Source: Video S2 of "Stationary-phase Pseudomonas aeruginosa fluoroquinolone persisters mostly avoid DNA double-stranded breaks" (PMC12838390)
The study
The authors treat stationary-phase P. aeruginosa with the fluoroquinolone levofloxacin (LVX), remove the drug, and follow single cells during recovery to ask how DNA double-stranded breaks relate to cell fate.

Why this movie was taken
It shows representative cells of strain PA14 carrying chromosomal, IPTG-inducible Gam-mScarlet, after 1 μg/mL LVX, on nutritive agarose pads. Gam binds double-stranded DNA ends; where it accumulates, the signal appears as a bright focus. mScarlet is false-coloured green over a greyscale image of the cells. The file joins several example clips one after another, so a change of scene is a new clip and not an event; the cell of interest is centred and/or boxed. Text printed on the frames names the category the authors gave the clip. The printed clock, apparently hours:minutes, presumably restarts with each clip; the last usable frame reads 21:20, and recovery was followed for 24 h. Scale bar 5 µm.

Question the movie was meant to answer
In each clip, does the cell of interest form a Gam focus, what becomes of any focus, and what happens to the cell and any descendants over time?

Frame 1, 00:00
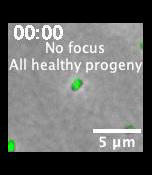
This stationary-phase *Pseudomonas aeruginosa* cell has just come off levofloxacin and has yet to show any regrowth. It is a stubby rod roughly 1.5 µm long, as expected for a starved cell that divided without much further growth.

Levofloxacin is known to trap gyrase and topoisomerase IV on DNA they have cut. The trapped complexes can become true double-stranded breaks when they are processed or when replication or transcription runs into them. Starved *P. aeruginosa*, including PA14, still transcribes, and blocking transcription partly protects it from levofloxacin (PMC10896071), so some breaks probably form during treatment; replication restarting on fresh nutrients may add more. Survival then depends on repair, mainly RecBCD- and RecA-driven recombination, which needs an intact second copy of the sequence.

Gam-mScarlet reports exposed ends by gathering on them, though bound Gam can also block RecBCD and hinder repair, as in *E. coli* (PMC3809393). Here it fills most of the cell without a distinct focus, so no large accumulation at breaks is evident. That does not exclude a few breaks, or ends still hidden within topoisomerase, especially in so small and bright a cell. Neighbours differ in brightness, probably reflecting uneven Gam expression. The authors class this cell as focus-free with healthy progeny, an outcome still to be seen.

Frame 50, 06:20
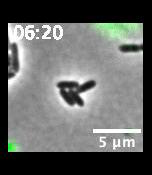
The cell has left its starvation lag and resumed the full cell cycle, yielding four descendants. It barely lengthens for over three hours, is still only about 1.7 µm at 03:40 and reaches 3 µm by 05:00, then its lineage divides twice before 06:20. The four rods are about 2 µm each and dark in phase contrast, so they look intact. Division this prompt once growth starts argues against a prolonged SOS division block and suggests that each daughter received a usable chromosome. The lag may have allowed repair, but stationary-phase cells must also rebuild their growth machinery.

No Gam focus appears. Gam-mScarlet falls to about a quarter of its starting brightness by 03:40, while the cell enlarges only by about a fifth, so growth dilution cannot explain the early loss; reduced synthesis, turnover or bleaching probably contributes, with dilution adding later. Brief breaks, or breaks after the signal fades, could be missed.

Neighbours fare differently: one near the lower edge never grows, while the elongated one above loses its dark body between 03:50 and 04:00 and leaves a pale, diffuse Gam cloud, probably by lysis.

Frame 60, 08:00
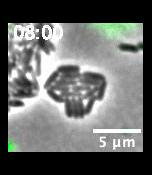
The surviving lineage is now in steady, rapid growth: its four cells become roughly sixteen, about two doublings in 100 minutes, after some five hours before the first divisions. One edge rod reaches about 3 µm by 07:40 and by 08:00 is two rods of about 2 µm, meeting at an angle. Normal division length and no filaments argue against a lasting SOS block, and repeated division means usable chromosomes are still being copied and segregated. Any remaining damage is probably minor or repaired.

As rods elongate against their sisters they buckle and slide into parallel rows, closing the central gap between 07:40 and 08:00. The paler interior is probably a phase-contrast effect of crowding rather than lysis.

No Gam focus appears, but with so little reporter signal left this is weak evidence. A separate lineage also expands, whereas the faintly Gam-positive rod at upper right barely grows, so recovery remains uneven between neighbours.

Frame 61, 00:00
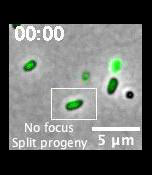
A new clip begins with a different, newly recovering PA14 cell, so the growing microcolony has not collapsed. This cell is still a short stationary-phase rod, about 1.9 µm long, with no regrowth yet. Its Gam-mScarlet fills the cell body broadly rather than gathering at one spot, so no large cluster of exposed DNA ends is evident; as before, ends hidden within trapped topoisomerase would be missed.

The authors label it "split progeny", by which they mean that its descendants include both healthy and non-dividing cells. Sisters could diverge if they inherit chromosomes with unequal damage, or if one completes repair and the other fails. Nothing here yet distinguishes these.

Neighbours already differ. Two rods are phase-dark with moderate, diffuse Gam, whereas a very bright one has no dark body, suggesting lost cytoplasmic density and perhaps damage, though poor focus could also explain it. Starting morphology and diffuse Gam therefore resemble the first clip's, and alone do not predict outcome.

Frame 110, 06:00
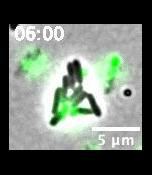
The boxed lineage is now splitting in fate: most descendants remain phase-dark rods, but two on its lower side lyse in turn, one between 04:40 and 04:50 and another between 05:00 and 05:10. Each time a dark body is lost and an irregular Gam patch opens within ten minutes. These patches are leaked reporter, not foci. The rods showed almost no Gam beforehand, so reporter was probably made shortly before death or fluoresces more strongly once released.

The founder divided before 01:50, far sooner than in the first clip, and gave about seven cells by 04:40. Death several generations later shows that early division does not guarantee recovery. Descendants probably inherited unequal damage, or met new breaks during replication.

Both phase-dark neighbours instead lengthened to over 3 µm without visible division, each with a faint Gam spot or patch near mid-cell, then lysed abruptly (right at 02:30–02:40, left at 03:50–04:00). That fits unrepaired breaks and SOS arrest. In other work, DNA damage in *P. aeruginosa* induces the pyocin-cluster endolysin Lys through RecA, causing explosive lysis (PMC4834629), and PA14 lacking RecA does not lyse explosively in levofloxacin (PMC10896071); that route may operate here. The lingering clouds may be Gam bound to released DNA.

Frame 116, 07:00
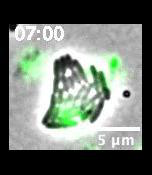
The surviving branch of this lineage is now in fast, regular growth, so death of two sisters has not stopped the rest. The lineage roughly doubles its visible rods within the hour; the long right-edge cell, for example, divides by 06:20 and its daughters elongate again. The rods stay near normal length, arguing against a lasting SOS block in most of them and suggesting that they inherited chromosomes they can copy and segregate.

The dead sisters' Gam persists as an irregular patch, smeared wider as growing rods push through it. Its total signal barely changes, so no further lysis is evident. A short rod beside it remains dark but barely grows, if at all; it may be impaired, though debris hides its outline.

Two right-edge rods gain a broad Gam signal as they push into the lysed neighbour's cloud, whose tail fades. This is probably leaked reporter lying on or around them, although renewed expression is possible. No distinct focus appears.

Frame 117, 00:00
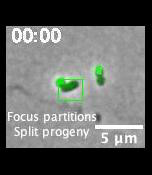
A new clip starts with a newly recovering cell, so the earlier colony's growth has not reversed. The boxed cell is a phase-dark stationary-phase rod about 2 µm long, with Gam-mScarlet spread through its body and no distinct focus or regrowth yet. The compact, very bright body touching its end is probably a neighbouring cell rather than a focus, though the two are hard to separate here.

The authors' label says that a focus will partition and the progeny will split. If broken ends appear on one chromosome copy, division could deliver that copy to one daughter and an intact one to her sister. That would make the unequal-inheritance idea from the previous clip directly visible, although an aggregate of Gam-mScarlet could also pass to only one daughter.

The nearby pair, probably two short cells meeting end to end, differ strongly in Gam brightness. This probably reflects uneven expression or cell condition, and does not by itself show more breaks.

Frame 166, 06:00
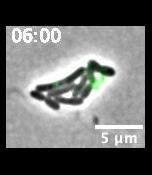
The boxed lineage is now dividing unequally: one branch carries Gam signal and the other multiplies with almost none. A Gam spot first stands out near mid-cell between 00:40 and 01:20, and lies off-centre by 01:50, when the founder is about 3.5 µm long. As the rod reaches about 5 µm at 03:00, only one half holds Gam patches; the founder nears 6.5 µm by 04:10, and by 04:50 a division separates the branches. The Gam-poor half then gives several rods of normal length by 06:00. The Gam-bearing branch is still a bent cell or pair nearly 5 µm long, which suggests delayed division.

This fits broken DNA passing to one daughter while her sister inherits a usable chromosome, though an aggregate could segregate likewise. Both branches remain dark, so no death is evident. The later, broader Gam is ambiguous because the branch touches a lysed pair's cloud.

That pair lost its outlines around 03:00 without growing. The bright touching body is indeed a cell: it dims and grows past 5 µm with a mid-cell Gam patch, probably division-delayed, so a bright cell without a dark body is not necessarily dead.

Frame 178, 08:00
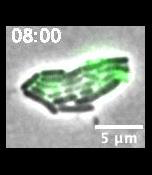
The lineage's fate has now split: the Gam-bearing branch dies while the Gam-poor branch keeps multiplying. The bent cell or pair is still phase-dark at 06:10, but by 06:20 its dark bodies are gone and Gam floods outward as a diffuse cloud. Loss within ten minutes points to sudden lysis, and the Lys endolysin proposed earlier could be responsible. This fits one branch inheriting irreparable breaks, though Gam binding itself or an aggregate could also have contributed.

The long neighbour with the mid-cell Gam patch probably lyses too, between 06:40 and 06:50: its continuous dark outline disappears and Gam spreads among the adjacent rods. That suggests its division delay did not end in successful repair.

The survivors roughly double the microcolony's size by 08:00, filling the vacated space at near-normal length, so they probably carry usable chromosomes. The Gam streaks along them appear only after the lyses and form no discrete focus, so they are most likely released reporter caught between cells rather than new breaks.

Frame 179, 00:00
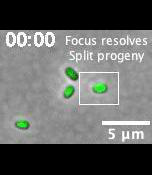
A new clip starts with another newly recovering cell, so the previous colony's growth and deaths have not reversed. The boxed cell is a stubby stationary-phase rod about 1.6 µm long, not yet regrowing. Gam-mScarlet fills it, brightest broadly along the middle where a rod is thickest, so there is no distinct focus yet.

The authors' label says a focus will form and resolve, yet the progeny will still split. If the focus disperses before division, that would fit repair of the ends, probably by recombination with an intact chromosome copy; in *E. coli*, stationary-phase cells with more than one chromosome survive fluoroquinolones better. Gam release, end degradation or reporter fading could also erase a focus. Split fates afterward would suggest incomplete repair, or new damage in one branch.

The three neighbours are similarly short with diffuse Gam at differing brightness, probably reflecting uneven expression rather than different numbers of breaks.

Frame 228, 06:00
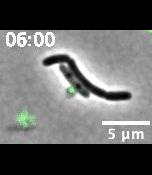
The boxed cell is now growing as an undivided filament, and the Gam signal gathered near its middle has disappeared. It lengthens from about 1.7 µm at 00:30 to 3.5 µm at 01:50, with Gam retreating into mid-cell patches. It then slows, most of all between about 03:00 and 04:10, reaching about 6.5 µm by 04:40, when only a faint off-centre Gam spot remains. By 04:50 no Gam is visible, and the filament surges to about 11 µm by 06:00. This fits SOS holding back division during repair, with growth freed as ends are rejoined. However, PA14 without RecA also lengthens in levofloxacin (PMC10896071), so length alone does not prove SOS, and reporter loss, dilution or bleaching could also hide a weak focus. Slight notches may be early septa.

Its neighbours fail differently. The distant rod reaches over 3 µm with a Gam patch, then lyses between 03:50 and 04:00, releasing a Gam cloud. The upper adjacent cell elongates, then pales by 03:20 but keeps its rod shape, suggesting that it leaked cytoplasm while its wall held. The bright lower cell never grows and abruptly loses its dark body between 05:30 and 05:40.

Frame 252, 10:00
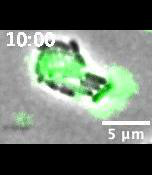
The filament first appears to recover, then many of its descendants die in bursts. Between 06:00 and 06:40 it divides at several places into near-normal rods that kink and slide apart, reaching roughly fifteen by 08:40. This release from the division block suggests that many copies were repaired well enough to segregate. The right-hand rods then barely lengthen, so growth stalls before death.

Between 08:40 and 08:50 much of the inner left group loses its dark outlines in a broad Gam cloud, which spreads until about 09:10. A right-edge rod vanishes into another cloud by 09:40, and a second near it by 10:00. Such abrupt loss fits lysis, possibly by the Lys endolysin, triggered by residual or replication-generated breaks. A plaque-forming prophage is less likely, since medium from levofloxacin-treated PA14 formed no plaques in other work (PMC10896071). Rods around the rim remain dark, so fates are split, though their viability is unproven.

The bright rod beside the right-hand cloud is probably coated with leaked reporter. The dying rods showed almost no Gam beforehand, although dark bodies display it well, so reporter was probably made late or fluoresces more once released. Either way, the earlier loss of signal is weaker evidence of repair than I suggested.

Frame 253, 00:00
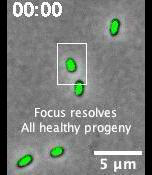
A new clip begins with another newly recovering cell, so the deaths in the previous lineage have not reversed. The boxed cell is a nearly oval stationary-phase rod, only about 1.5 µm long, and has not started to regrow. Gam-mScarlet fills it almost evenly without a focus, although a display this close to saturation could mask one.

The authors' label says a focus will form and resolve, and that all progeny stay healthy. Since the previous clip's focus also vanished yet many descendants died, losing a focus does not by itself secure a lineage. The difference may lie in how completely every chromosome copy is repaired before division, or in whether new breaks arise later. A temporary division delay followed by normal-length, intact rods would support successful repair.

The four neighbours are also short, about 1.5–2 µm, and similarly bright, so neither shape nor starting Gam level yet singles out the survivor.

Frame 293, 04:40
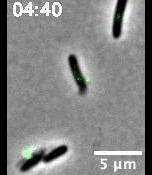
The boxed cell has resumed growth but not yet divided, and its Gam has gathered into a focus that is already weakening. It lengthens from 1.5 to about 1.9 µm by 01:20, then to nearly 4 µm. Gam dims while still diffuse at 02:30, is most compact around 03:30, then remains as off-centre patches. Exposed ends may be forming as replication restarts, but fading of unbound Gam could simply reveal older breaks. Undivided growth fits SOS delaying division, though this length alone does not prove it.

The lower-left neighbours offer a natural comparison. The rod without a focus divides by 03:30 and its two daughters stay dark, whereas its partner, with a Gam focus since about 01:20, lyses between 03:30 and 03:40 into a Gam cloud. That supports persistent breaks being dangerous. The upper rod also carries a mid-cell focus, now fainter, and keeps elongating.

The touching cell barely grows and lyses between 03:00 and 03:10 without a focus, so foci do not precede every death. Its remnant probably explains the boxed cell's pale lower tip and the Gam wisp beside it.

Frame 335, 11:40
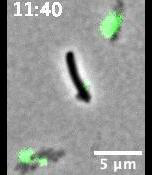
The boxed cell loses its Gam focus but stays undivided, creeping from about 4 to 5.5 µm in seven hours as all its neighbours die. Its internal patches fade after 06:30 and are gone by about 07:10; the persistent wisp lies outside. Growth of only about a third cannot dilute Gam away, and the lysed cells' clouds stay bright, arguing against simple bleaching. End repair is plausible, but so are Gam release and turnover. The slow growth and absent division fit a lingering SOS block or metabolic impairment, so recovery is unproven. The skewed lower tip probably reflects growth past the dead neighbour's remnant, though a bulge is possible.

The focus-bearing upper rod lyses between 05:40 and 05:50. Both focus-free lower daughters, barely growing after division, lyse too: one between 05:50 and 06:00, its sister between 07:20 and 07:30. This weakens my earlier comparison, since lacking a focus did not protect them. The upper cloud later enlarges, perhaps as released DNA spreads.

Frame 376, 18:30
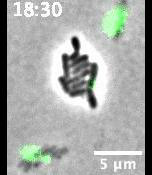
The boxed cell has now recovered: after more than fifteen hours undivided, its division block lifts and its descendants multiply. It creeps from about 5.5 to 6 µm by 14:00 and reaches 7 µm by 15:00. It kinks at 15:20 and is four rods of about 2 µm by about 16:00. Nearly two further rounds give around a dozen by 18:30. Growth quickening just before division fits damage clearing and SOS inhibition, probably by SulA, being relieved. Several cuts within roughly 40 minutes suggest that multiple usable chromosomes were already separated.

No descendant lyses or forms a clear focus, which strengthens the case for repair, although the rods carry so little visible Gam that a weak focus could be missed. The Gam wisp stays in place while rods slide beneath it, so it is probably neighbour debris. The skewed tip also looks like debris, since the lower rod grows past it.

The slow phase was therefore compatible with survival, whereas the previous lineage filamented fast and partly died, so speed of regrowth does not predict outcome.

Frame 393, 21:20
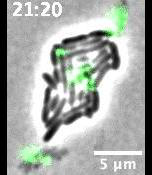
The recovered lineage keeps multiplying, but at least one descendant probably lyses late, so health across the whole microcolony is not complete. Rods increase to roughly thirty by 21:20, and most at the rim remain dark and near normal length, arguing against a general return of the SOS block.

Between 20:20 and 20:30, dark bodies in the interior disappear as a Gam cloud opens beside the old wisp, raising the local signal about twentyfold; by 21:20 it breaks into patches among moving rods. This resembles the earlier lyses, possibly through the Lys endolysin, and updates my note that no descendant lysed. Residual or replication-generated breaks could trigger it, but in other work a few untreated *P. aeruginosa*, including PA14, also lyse explosively (PMC4834629). Spread of the trapped wisp cannot account for so much new signal.

A compact Gam spot appears at an upper-left rod between 20:50 and 21:00, where the dark body also pales, so it is probably a second, smaller lysis, though a late focus is possible. The upper-right rod probably picks up Gam where it pushes into the dead neighbour. The authors' "healthy" label may therefore describe sustained growth rather than survival of every cell.

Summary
Levofloxacin traps topoisomerases on cut DNA, so regrowing cells must probably repair breaks before dividing safely. All five founders start as short rods with diffuse Gam-mScarlet and no distinct focus, yet their lineages diverge. In clip 1, a focus-free cell waits about five hours, then reaches roughly sixteen intact rods by 08:00. In clip 2, the founder divides before 01:50, but two descendants lyse between 04:40 and 05:10 while sisters multiply. In clip 3, one branch carries Gam patches and lyses between 06:10 and 06:20; the Gam-poor branch proliferates. In clip 4, a Gam focus fades by 04:50, an 11 µm filament divides from 06:00, and many descendants lyse in bursts between 08:40 and 10:00. In clip 5, the focus is gone by about 07:10, division waits until 15:20–16:00, and about thirty rods exist by 21:20 despite probable late lysis. These patterns fit SOS-delayed division, repair and unequal damage inheritance, though no SOS or repair reporter was imaged, and PA14 without RecA also lengthens in levofloxacin (PMC10896071).

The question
Partly. No distinct focus appears in the boxed cells of clips 1 and 2; descendants are healthy to 08:00 and split (from 04:40), respectively. In clip 3, a Gam focus seen by 01:20 becomes patches that stay with one branch, which dies by 06:20 while its sister branch grows. Foci disappear in clips 4 (by 04:50) and 5 (by 07:10); clip 4's progeny then split by 10:00, whereas clip 5's mostly thrive, with one probable lysis at 20:20–20:30 and perhaps another at 21:00. Thus neither lacking nor losing a focus guarantees that every descendant survives. Repair remains inferred, since visible Gam fades from intact cells even without dilution. Selected examples cannot give frequencies, and later fates go unseen.

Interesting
1. Clustered lysis after apparent recovery (clip 4, 08:40–10:00). Residual breaks could trigger the RecA-dependent pyocin-cluster endolysin Lys (PMC4834629) in sisters together; a plaque-forming prophage is less likely (PMC10896071). The lysis is fairly certain, its cause is not. Test Δlys and ΔrecA strains with a pyocin-promoter reporter.

2. A long, slow-growing phase followed by several divisions within about 40 minutes (clip 5, 15:20–16:00). The cell may have repaired and separated several chromosomes before SOS released division. The timing is clear, the mechanism moderately likely. Label origins and nucleoids, add SOS and SulA reporters, and compare ΔrecA and ΔsulA.

3. Rods with almost no visible Gam leave large, lasting Gam clouds within ten minutes (clips 2, 4 and 5; for example clip 4, 08:40–08:50 and 09:30–09:40). One clip 2 neighbour releases over thirty times the signal it showed just before. Dark founders display Gam well, so masking is unlikely. Expression may surge before death, or Gam-mScarlet may fluoresce more once released; lingering clouds may be Gam bound to released DNA. I am confident of the clouds, unsure of their basis. Quantify unmerged fluorescence, stain extracellular DNA, add DNase, and compare mScarlet without Gam.

